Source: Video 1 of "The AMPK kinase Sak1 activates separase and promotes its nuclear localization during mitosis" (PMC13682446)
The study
Separase (Esp1 in yeast) cuts the cohesin that holds sister chromatids together. The authors ask whether the kinase Sak1 takes part in controlling separase during mitosis, using yeast mutants, biochemistry and live imaging.

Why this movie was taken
To compare separase in control cells and in cells lacking the SAK1 gene (sak1Δ), mixed in the same field. Both strains carry Esp1-eGFP (green, separase). Only the control (WT) strain carries Htb2-mCherry (red, nuclei), so cells without red are sak1Δ. Cells were arrested in metaphase by Cdc20 depletion, released into anaphase by Cdc20 re-addition, and held on concanavalin-coated chambers. Airyscan2 confocal imaging. Three panels show the same field: EGFP, mCherry, and merge. The printed clock runs from 0 to 48 min over 17 frames, about 3 min per frame if even, although the caption says 2 min. Scale bar 10 µm.

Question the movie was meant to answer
Where is separase in the cell over time after release from metaphase arrest, and does this differ between control and sak1Δ cells?

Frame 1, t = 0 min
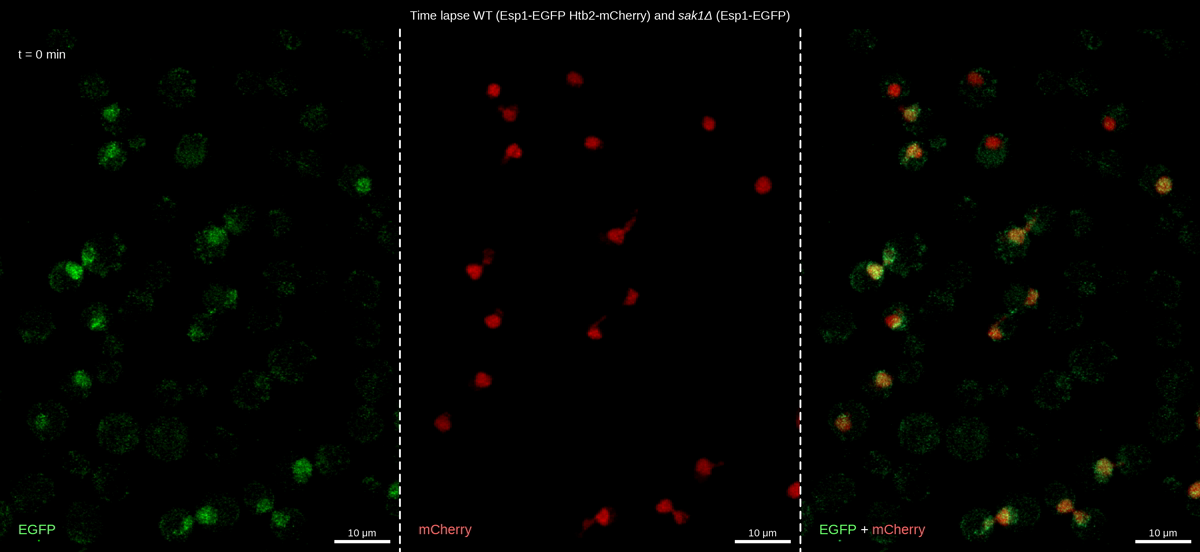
Budding yeast keeps sister chromatids paired with cohesin rings until separase (Esp1) cuts them. Before anaphase, the securin Pds1 both inhibits Esp1 and helps it reach the nucleus and spindle (PMC5880407). Cdc20 then activates the APC/C, Pds1 is destroyed, and Esp1 is freed to cleave cohesin. Mitosis is closed, so the nuclear envelope stays intact and Esp1's access to chromosomes depends on nuclear import and retention. Depleting Cdc20 holds cells just before this switch. Restoring it lets the movie ask where Esp1 goes, and whether Sak1 matters.

At time zero most control cells, identified by Htb2-mCherry, concentrate Esp1 over a main chromatin mass, as expected if securin-bound separase is stored in the nucleus. Several of these nuclei reach into the bud neck, and in two of them Esp1 also fills a chromatin-poor lobe across the neck, so it probably marks nucleoplasm as well as chromatin. One cell is already in anaphase, with two masses about 9 µm apart and a thread of Esp1 between them. Four rounded control nuclei in the upper field hold little Esp1, perhaps because those cells escaped the arrest.

The sak1Δ cells, lacking Htb2, show only faint, scattered Esp1, about as weak as control cytoplasm, with no obvious nuclear concentration. That suggests poor nuclear accumulation, but lower Esp1 levels, a different cell-cycle stage or the focal plane could contribute, and their nuclei are unmarked. Some bodies without Htb2 are buds of control cells.

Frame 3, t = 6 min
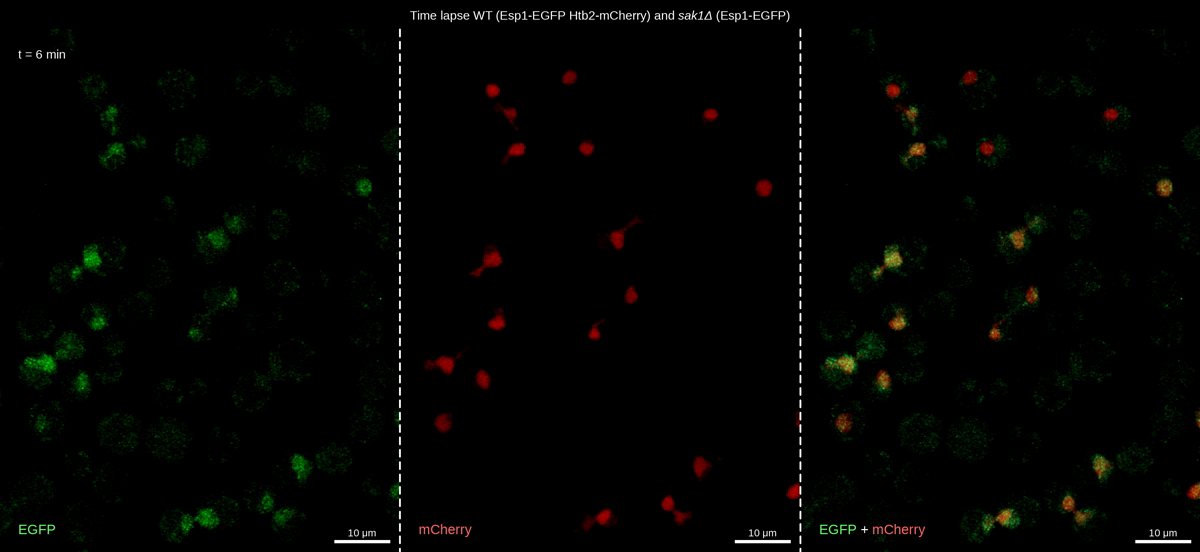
Most control cells are still at or near metaphase six minutes after release, with Esp1 concentrated over one main chromatin mass. In one budded cell at left, about four-fifths of the chromatin lies in one cell body at first, roughly a third at 3 min, and less than a fifth at 6 min, when only a trailing tail remains there. The receiving lobe already held Esp1 at time zero, ahead of the bulk chromatin, and Esp1 then shifts along with it. That fits one nucleus spanning the neck while its chromatin slides through. Such transits are known in Cdc20-depleted yeast, where the envelope stays across the neck and opposed pulls by cytoplasmic microtubules move the chromatin (PMC5365125), so this is probably transit and not sister separation.

In the cell already in anaphase, the two chromatin masses stay about 9 µm apart. Its Esp1 traces a thin line between them throughout, probably the elongated spindle, where separase is known to bind.

The sak1Δ cells remain faint and diffuse. The new Esp1-rich control cell at left, with a thin chromatin prong reaching toward its neck, arrived between frames, so it is not evidence of import.

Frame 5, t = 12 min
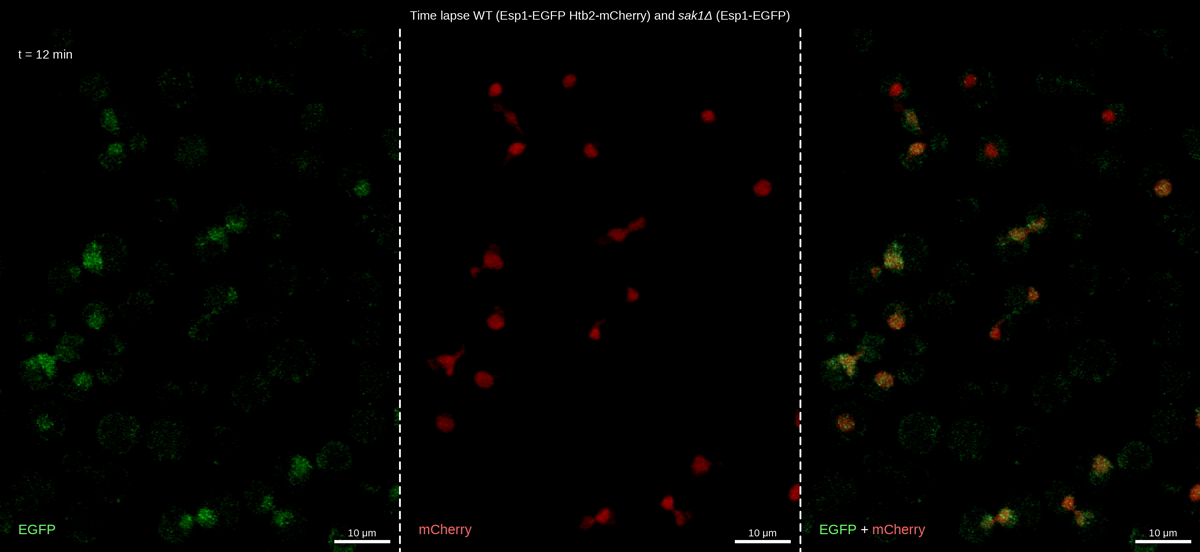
Release is proving gradual: twelve minutes after Cdc20 returns, most control cells still keep Esp1 over one main chromatin mass. The clearest change is in a central budded cell, whose chromatin had only a thin extension through the neck. By 9 min more has passed through, and by 12 min two unequal lobes about 4 µm apart straddle the neck, both holding Esp1. This could be early anaphase, with freed separase cutting cohesin as the spindle elongates, or chromatin being pulled through the neck. Continued separation would favour anaphase.

Other control nuclei change shape without clearly dividing. At left, the prong that the newly arrived nucleus already carried toward its neck thickens. In the upper field, a nucleus draws out a thin tail until it spans about 7 µm at 12 min. Both suggest microtubule forces on an intact nucleus.

In the cell already in anaphase, the masses remain about 9 µm apart, so elongation has probably stalled or finished. Its Esp1 line is hard to see at 9 min but clear at 12 min, so the spindle probably persists and focus explains the gap.

The sak1Δ cells still show no clear nuclear Esp1 concentration.

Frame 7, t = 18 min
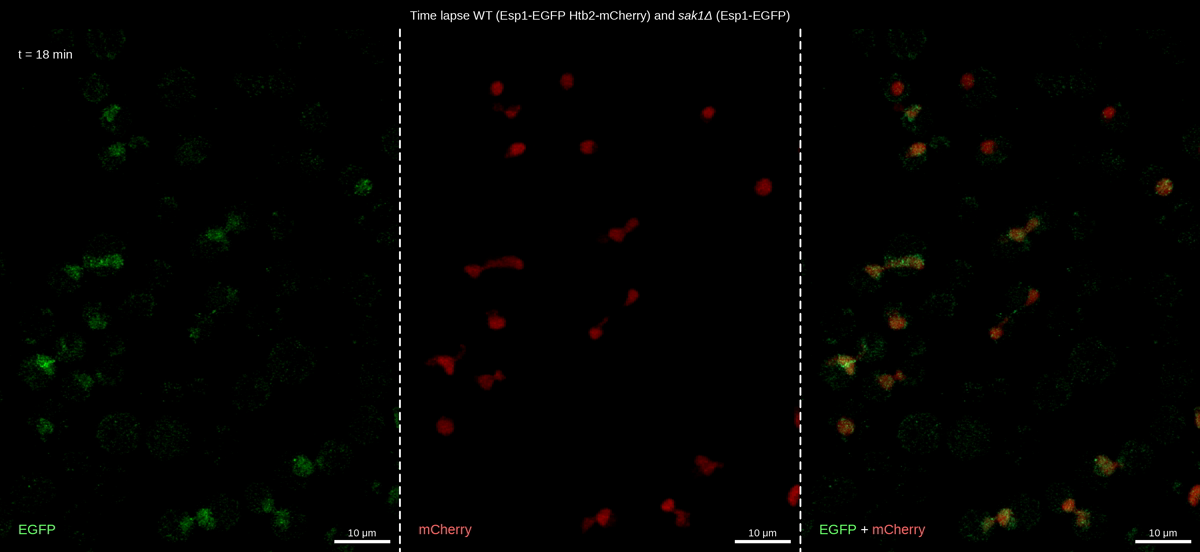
One control cell has probably entered anaphase. It is the left-hand cell whose chromatin earlier slid through its neck, and until 15 min it kept most chromatin in the receiving body and a small lobe in the other, about 4 µm away. By 18 min the chromatin is a stretched band, its end-to-end span up from 7 to almost 11 µm. Such an abrupt stretch is what cohesin cleavage followed by spindle elongation should produce, and it exceeds anything seen during the earlier transit. Esp1 lines much of the stretched nucleus, so it is not lost from the nucleus as elongation begins.

The two-lobed central cell has not separated further, which weakens the early-anaphase reading for it. The upper nucleus that had drawn out a tail shortens again to under 5 µm, so that stretch was reversible. Another control nucleus pushes about a quarter of its chromatin through its neck, and the pronged one now contains a short, bright Esp1 streak, perhaps spindle-bound separase.

The cell already in anaphase stays about 9 µm long, and its Esp1 line persists. The sak1Δ cells remain diffuse, with no visible nuclear Esp1 concentration or elongation.

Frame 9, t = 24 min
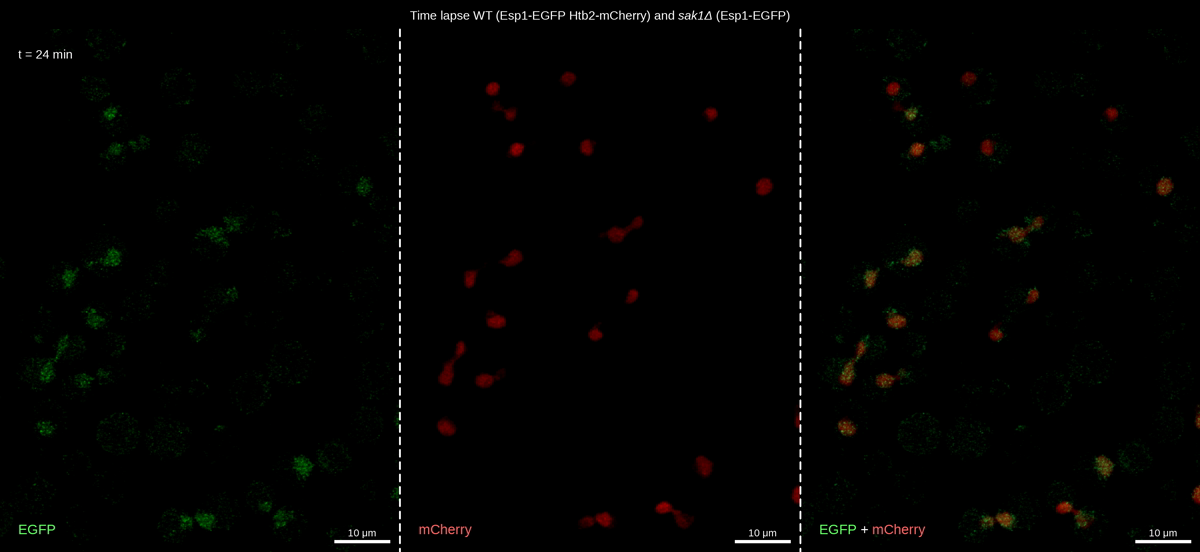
The control cell that stretched its nucleus at 18 min has now segregated its chromatin, strengthening the anaphase reading. Its continuous band thins to a narrow bridge by 21 min, and by 24 min two compact masses sit almost 9 µm apart with at most a faint strand between them. Its end-to-end span has grown by only about 1 µm since 18 min, so the first elongation was fast and the later step was mainly clearing trailing chromatin toward the poles. Esp1 lines the bridge at 21 min, then marks both masses, so each daughter nucleus probably inherits separase.

The pronged nucleus next sends substantial chromatin through its neck, forming two Esp1-containing lobes about 5 µm apart, joined by a thin waist. This is probably early anaphase, though transit remains possible. Its nuclear Esp1 has fallen to roughly half its 18 min level, beyond the general dimming. Its neighbour instead withdraws most of its small lobe, showing that such extensions can be reversible, yet Esp1 stays across that neck with little chromatin, as if a nucleoplasmic lobe remains there.

In the first anaphase cell, chromatin tails shorten and the Esp1 line fades, perhaps through spindle disassembly, bleaching or focus. The sak1Δ cells show only diffuse Esp1, without visible nuclear accumulation.

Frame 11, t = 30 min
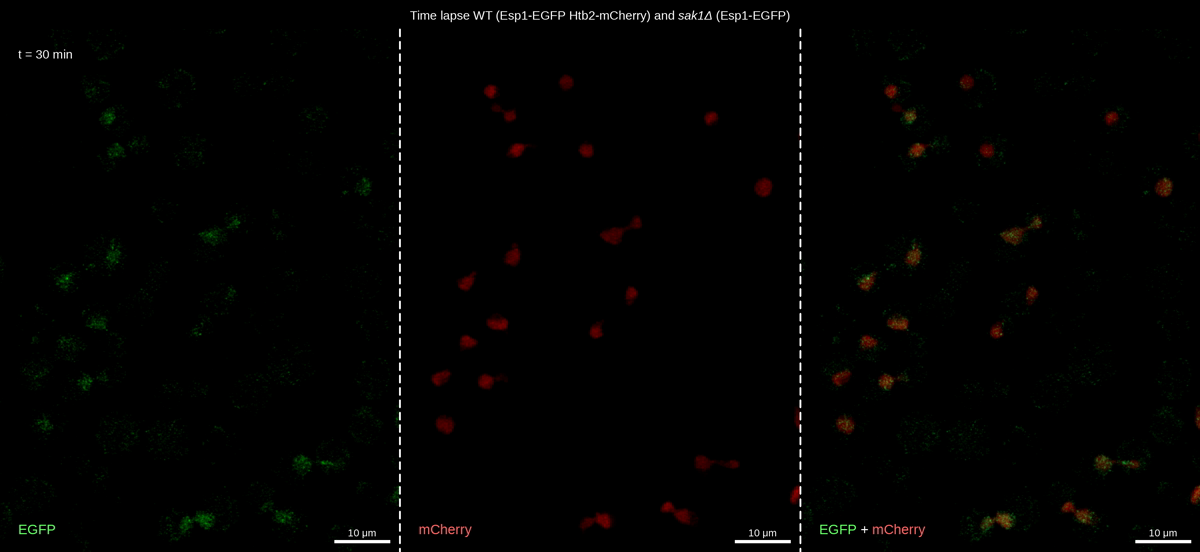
The pronged control nucleus is now clearly in anaphase, which makes simple transit unlikely. Its two lobes, about 5 µm apart centre to centre at 24 min, keep only a thread between them at 27 min and reach roughly 8 µm by 30 min with no link. This fits cohesin loss followed by spindle elongation. Its nuclear Esp1 falls well below what the general dimming predicts, to near a quarter of its 18 min level, so separase is probably leaving or being lost from this nucleus as it segregates.

A second control cell, at lower right, keeps its bulk chromatin in one body until 27 min, with at most a thin thread into the neck, when Esp1 appears at its neck-facing side. By 30 min a third of the chromatin lies across the neck, its lobe about 5 µm away, with an Esp1 streak along the connection, probably spindle-bound. This may be anaphase onset, but transit is still possible.

In the cell that segregated earlier, the masses creep apart to about 9.5 µm, a slower step than the first stretch. Esp1 briefly forms a streak between them at 27 min and is nearly gone by 30 min, perhaps as the spindle changes or moves out of focus. Both masses keep Esp1.

The two-lobed central nucleus still has not separated. The sak1Δ cells remain diffuse; Esp1 also dims in undivided control nuclei, so bleaching probably contributes to the fading.

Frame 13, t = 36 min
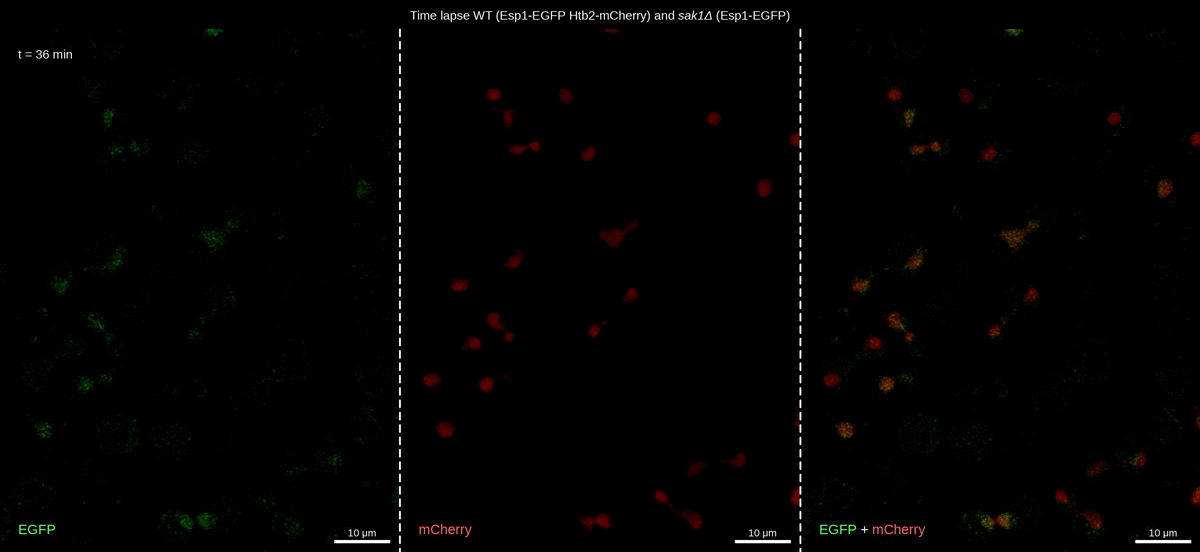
Anaphase is now under way in more control cells. At lower right, the cell that had just sent chromatin through its neck loses its visible bridge by 33 min, and its masses part from about 5 to almost 8 µm by 36 min, so anaphase now looks far more likely than transit. Esp1 still marks both masses at 33 min, then drops by more than half by 36 min while undivided nuclei barely change. So this nucleus loses separase abruptly, within minutes of splitting, probably as securin destruction ends its retention. The surrounding cytoplasm does not visibly brighten, so degradation, or dilution below what is displayed, are both possible. A neighbouring nucleus also stretches, its masses about 7 µm apart with a thin link, and its Esp1 falls in the same 3 min.

Two others may be starting. Left of centre, a nucleus forms a prong at 33 min, then two lobes about 4 µm apart joined by an Esp1 streak, probably on the spindle. At upper left, Esp1 shows across the neck before substantial chromatin does, then marks both of two joined lobes about 3 µm apart. Transit remains possible for both.

The earlier segregated pair at left widens to almost 11 µm, keeps Esp1 on both masses, and shows an Esp1 streak between them again at 33 min, so its spindle had probably not gone. The central two-lobed nucleus stays connected. The sak1Δ cells still show only diffuse Esp1; without a chromatin marker, their division cannot be judged.

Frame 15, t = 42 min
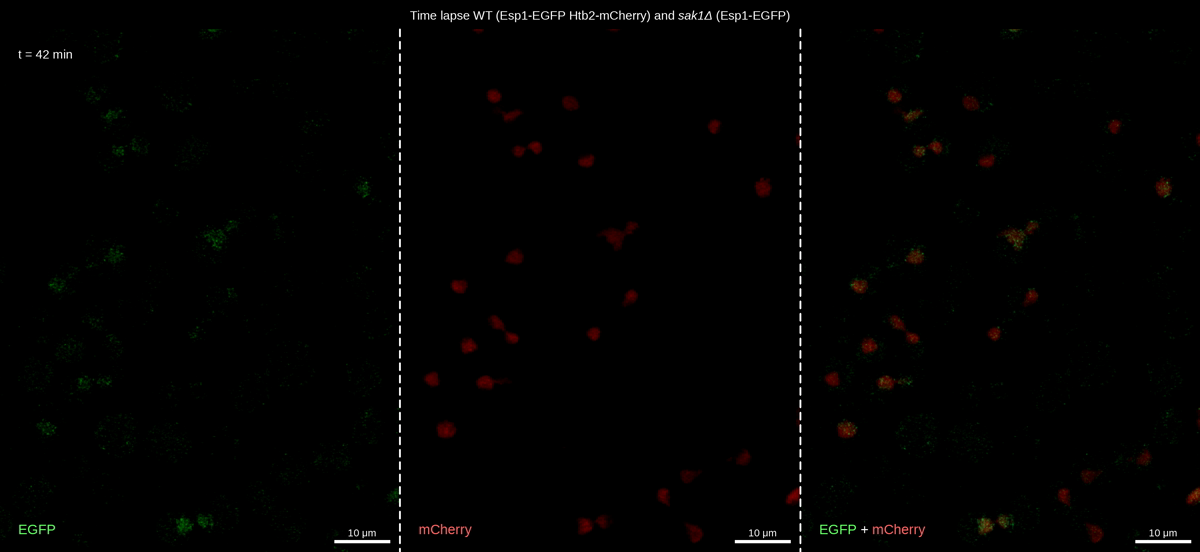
Anaphase elongation continues in the two lower-right control cells. One widens its chromatin masses from almost 8 to about 10.5 µm, and its neighbour's link thins to a faint strand at 39 min and is gone by 42 min, with its masses almost 9 µm apart. With sisters free, spindle elongation probably drives this separation. Esp1 is now barely visible in both, while some undivided nuclei nearby keep theirs, so uniform bleaching cannot explain the loss. Securin destruction may reduce Esp1's nuclear retention, but the separated pair at left, now about 11 µm apart, keeps Esp1 on both masses and in faint specks between.

Other cells behave as if still arrested. In the bottom control cell, chromatin shifts through the neck between 36 and 39 min, from mostly in one body to about two-thirds in the other, without lobes separating: a transit. Esp1 is bright on both sides. Left of centre, the lobes become more equal yet remain joined at about 4 µm as the Esp1 streak disappears and nuclear Esp1 falls by about half beyond dimming, which hints at anaphase. The upper-left lobes stay about 3 µm apart with a faint link, while more of the chromatin passes to the far side, so transit is at least as likely there.

The central nucleus stays connected with Esp1 in both lobes. The sak1Δ cells still show only faint, diffuse Esp1.

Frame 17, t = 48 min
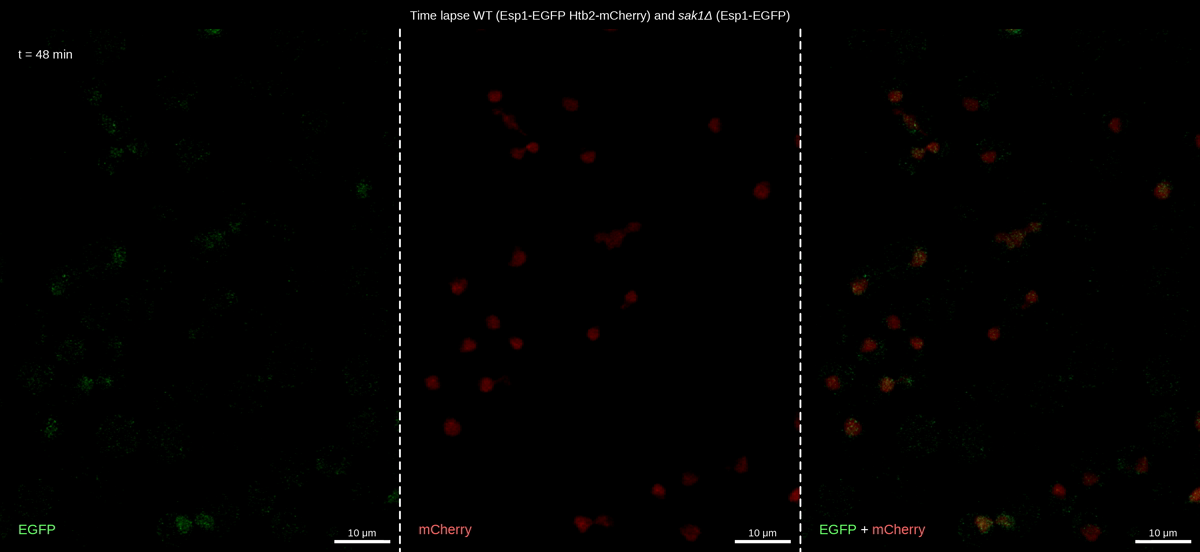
Anaphase becomes the better reading for the left-of-centre control nucleus. Its joined lobes lose their chromatin link by 45 min and part from about 4 to 5.5 µm by 48 min, which fits cohesin loss and spindle elongation better than transit. Little Esp1 remains on either mass, and most of it had gone before the gap opened, as might follow if securin destruction both activates separase and ends its nuclear retention. Esp1 is also nearly absent from the lower-right pairs, now about 10 µm apart. Several undivided nuclei still hold Esp1, so this loss exceeds the overall dimming, but the widely separated left pair, about 12 µm apart, keeps its Esp1.

At upper left, one nucleus draws out to about 7 µm at 48 min, but it made an equally long stretch at 12 min and drew back, so microtubule pulling is the likelier cause. The paired lobes nearby stay about 3 µm apart with chromatin still between them, which argues against anaphase there. The central nucleus remains connected. Near the left-of-centre cell, one undivided nucleus still holds over a quarter of its Esp1 in a chromatin-poor lobe across the neck.

The sak1Δ cells end as they began, with faint, diffuse Esp1. Over the movie this supports a need for Sak1 in concentrating separase in the nucleus, but Esp1 abundance and cell-cycle stage remain uncontrolled here, and sak1Δ nuclei are unmarked.

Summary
Securin holds separase (Esp1) inactive and helps bring it into the nucleus (PMC5880407). Cdc20 then triggers securin destruction, so Esp1 can cut cohesin and the spindle can pull the sisters apart inside an intact nuclear envelope. At 0 min most Htb2-mCherry control nuclei concentrate Esp1, and one cell already has chromatin masses about 9 µm apart. Release is gradual. The left-hand cell first slides its chromatin through the neck (0–6 min), then stretches abruptly by 18 min, forms two masses by 24 min and creeps on to about 12 µm by 48 min. The pronged nucleus divides by 27–30 min, two lower-right cells do so around 33–42 min, and a left-of-centre cell at 45–48 min. Several nuclei never visibly divide; one shifts chromatin across its neck at 36–39 min and another stretches and recoils, as arrested nuclei do. Esp1 lines some stretched nuclei and the presumed spindle. It then drops in four segregating nuclei, in the lower-right pair by more than half in 3 min, faster than the overall dimming, but one separated pair keeps it. Throughout, the sak1Δ cells show only faint, diffuse Esp1, and no division can be scored in them.

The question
The movie answers this partly. In control cells, Esp1 is concentrated in most nuclei before anaphase (0–12 min), follows the elongating nucleus (18–24 min), and declines in several, but not all, segregating nuclei (from 24 min, most sharply at 33–36 min). Cells without Htb2 never show comparable accumulation, although unmarked nuclei can reveal Esp1 by this method: in a companion movie, SAK1-E50K cells without Htb2 show it clearly. The contrast is clearest at 0 and 12 min, before the signal dims, and it supports a role for Sak1 in concentrating Esp1 in the nucleus. It does not separate impaired import or retention from lower Esp1 abundance or a different cell-cycle stage. The sak1Δ cells are no brighter than control cytoplasm, so the missing nuclear Esp1 is not visibly piled up outside the nucleus. Some of the faint signal may be background, since untagged cells in another companion movie are also faintly visible. The sak1Δ nuclei are unmarked, so the movie cannot show Esp1 dynamics during their anaphase, or whether they enter it.

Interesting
1. In a bottom-row control cell, Esp1 occupies lobes on both sides of the neck while chromatin lies mostly in one, then mostly in the other (0, 24, 48 min). Two other nuclei also hold Esp1 in a chromatin-poor lobe across the neck. Esp1 may fill nucleoplasm independently of bulk chromatin; in Cdc20-depleted yeast the envelope is known to span the neck while chromatin moves through it (PMC5365125). Moderate confidence; image a nucleoplasmic marker and a nuclear-envelope marker.

2. Esp1 falls abruptly in the lower-right pairs within minutes of splitting, but persists in the widely separated left pair for about 30 min after its stretch. Securin loss, nuclear export or Esp1 turnover may be timed differently between cells. Moderate confidence in the difference, low in its cause, because faint diffuse signal is hard to see; image tagged securin and a stable nuclear reference together with Esp1, in z-stacks.

3. Some Htb2-positive nuclei, mainly in the upper field, hold little Esp1 from the start and stay undivided. They may be cells outside the metaphase arrest, so weak nuclear Esp1 need not require SAK1 loss. Low confidence about their stage; add spindle-pole and bud-neck markers, and compare stage-matched sak1Δ cells carrying a nuclear marker.

